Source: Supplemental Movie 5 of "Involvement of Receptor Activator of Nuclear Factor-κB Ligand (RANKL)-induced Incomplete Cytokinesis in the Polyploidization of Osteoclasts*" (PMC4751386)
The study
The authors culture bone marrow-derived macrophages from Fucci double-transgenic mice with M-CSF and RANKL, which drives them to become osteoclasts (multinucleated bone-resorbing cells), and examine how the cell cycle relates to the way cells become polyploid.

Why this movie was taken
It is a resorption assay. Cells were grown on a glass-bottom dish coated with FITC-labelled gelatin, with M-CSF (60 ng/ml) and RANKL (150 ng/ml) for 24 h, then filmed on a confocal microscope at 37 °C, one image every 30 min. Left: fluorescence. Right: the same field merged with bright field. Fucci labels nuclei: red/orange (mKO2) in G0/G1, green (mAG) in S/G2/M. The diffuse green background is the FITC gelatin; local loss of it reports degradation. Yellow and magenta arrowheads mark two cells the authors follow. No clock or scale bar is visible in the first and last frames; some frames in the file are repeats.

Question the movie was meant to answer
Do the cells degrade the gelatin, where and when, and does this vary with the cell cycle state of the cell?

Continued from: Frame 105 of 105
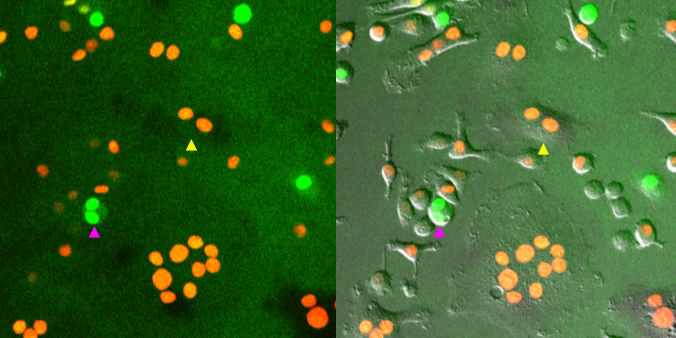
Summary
M-CSF keeps macrophage precursors alive and cycling, while RANKL drives them toward fusion and matrix digestion. Every fourth picture in the file is a repeat, so its 105 frames hold 79 distinct images, or 39 h of filming at 30-min intervals after 24 h of RANKL.

Through about 17 h (frame 47), precursors crawled, entered S phase and divided, usually into separate daughters, with no detectable gelatin loss. Between about 17 and 22 h (frames 48–60), more nuclei carried mKO2-Cdt1. The magenta-marked cell became binucleate after an apparently incomplete cytokinesis. Digestion then appeared, first as faint spots beneath single-nucleus mKO2-positive cells (about 20.5 h, frame 56) and within an hour beside a large mKO2-positive cell that had probably just fused with a neighbour (frame 59).

The large cell went from two nuclei to nine between 30 and 36.5 h (frames 80–99), probably by fusion, some partners bringing more than one nucleus. The yellow-marked cell resorbed with one nucleus and had two from about 35.5 h. The magenta-marked binucleate cell entered S phase at about 33.5–34 h (frames 91–92). At 39 h, mononucleate precursors were still dividing beside resorbing osteoclasts.

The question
The cells do degrade gelatin, late and locally, beneath or beside mKO2-positive G0/G1 cells. Loss was about a fifth to a quarter at the first mononucleate sites, about 40% under the yellow-marked cell, and more than half under the large cells. Strong patches could form within 30–60 min. The deep ones stayed dark to the end, favouring proteolysis over reversible acid dimming of FITC.

No mAG-positive cell was seen to make a patch. Gelatin newly darkened at roughly one in ten places where mKO2 nuclei had been, but at none convincingly where mAG nuclei had been, even after those cells had moved on.

The movie answers the cell-cycle part only partly. G0/G1 is not sufficient, since many mKO2-positive cells left no clear patch. Maturity rises alongside it, and size or multinucleation accompanies the deepest loss. One patch arose beside the magenta-marked cell in G1, but the large cell was close enough to have made it. So no followed cell was clearly seen digesting in G0/G1 and then stopping in S/G2.

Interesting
1. The magenta-marked cell's two small daughters were replaced by one cell within 30 min (frames 47–48), and its two nuclei later exchanged mKO2 for mAG together (frames 89–96). They probably share a cytoplasm after incomplete cytokinesis, and so one S-phase trigger. I am confident of the synchrony and fairly confident of the origin. A live membrane label through the division, and EdU, would test each.

2. Weakly mKO2-positive nuclei seemed to join the large cell and approach its nuclei in brightness within 30–60 min (frames 57–60 and 83–99). They may import Cdt1 reporter after fusion, though flattening into focus could add to this, and fusion may favour G0/G1. Fusion is likely; the phase preference is tentative. Mixing cells with different membrane and cytoplasmic labels, and comparing fusion rates between sorted phases, would test this.

3. Digestion began under single-nucleus cells, and the yellow-marked cell made a deep patch while apparently mononucleate, leaving and returning (frames 56–60 and 81–93). Digestive capacity may precede fusion, which then raises it; in other work, osteoclasts that cannot fuse for lack of OC-STAMP still resorb, but 3.5-fold less area (PMC4456411). Altered matrix may also attract cells back. I am fairly sure of the first and unsure of the last. Blocking DC-STAMP here, imaging podosomal actin, and offering pre-digested patches would test them.

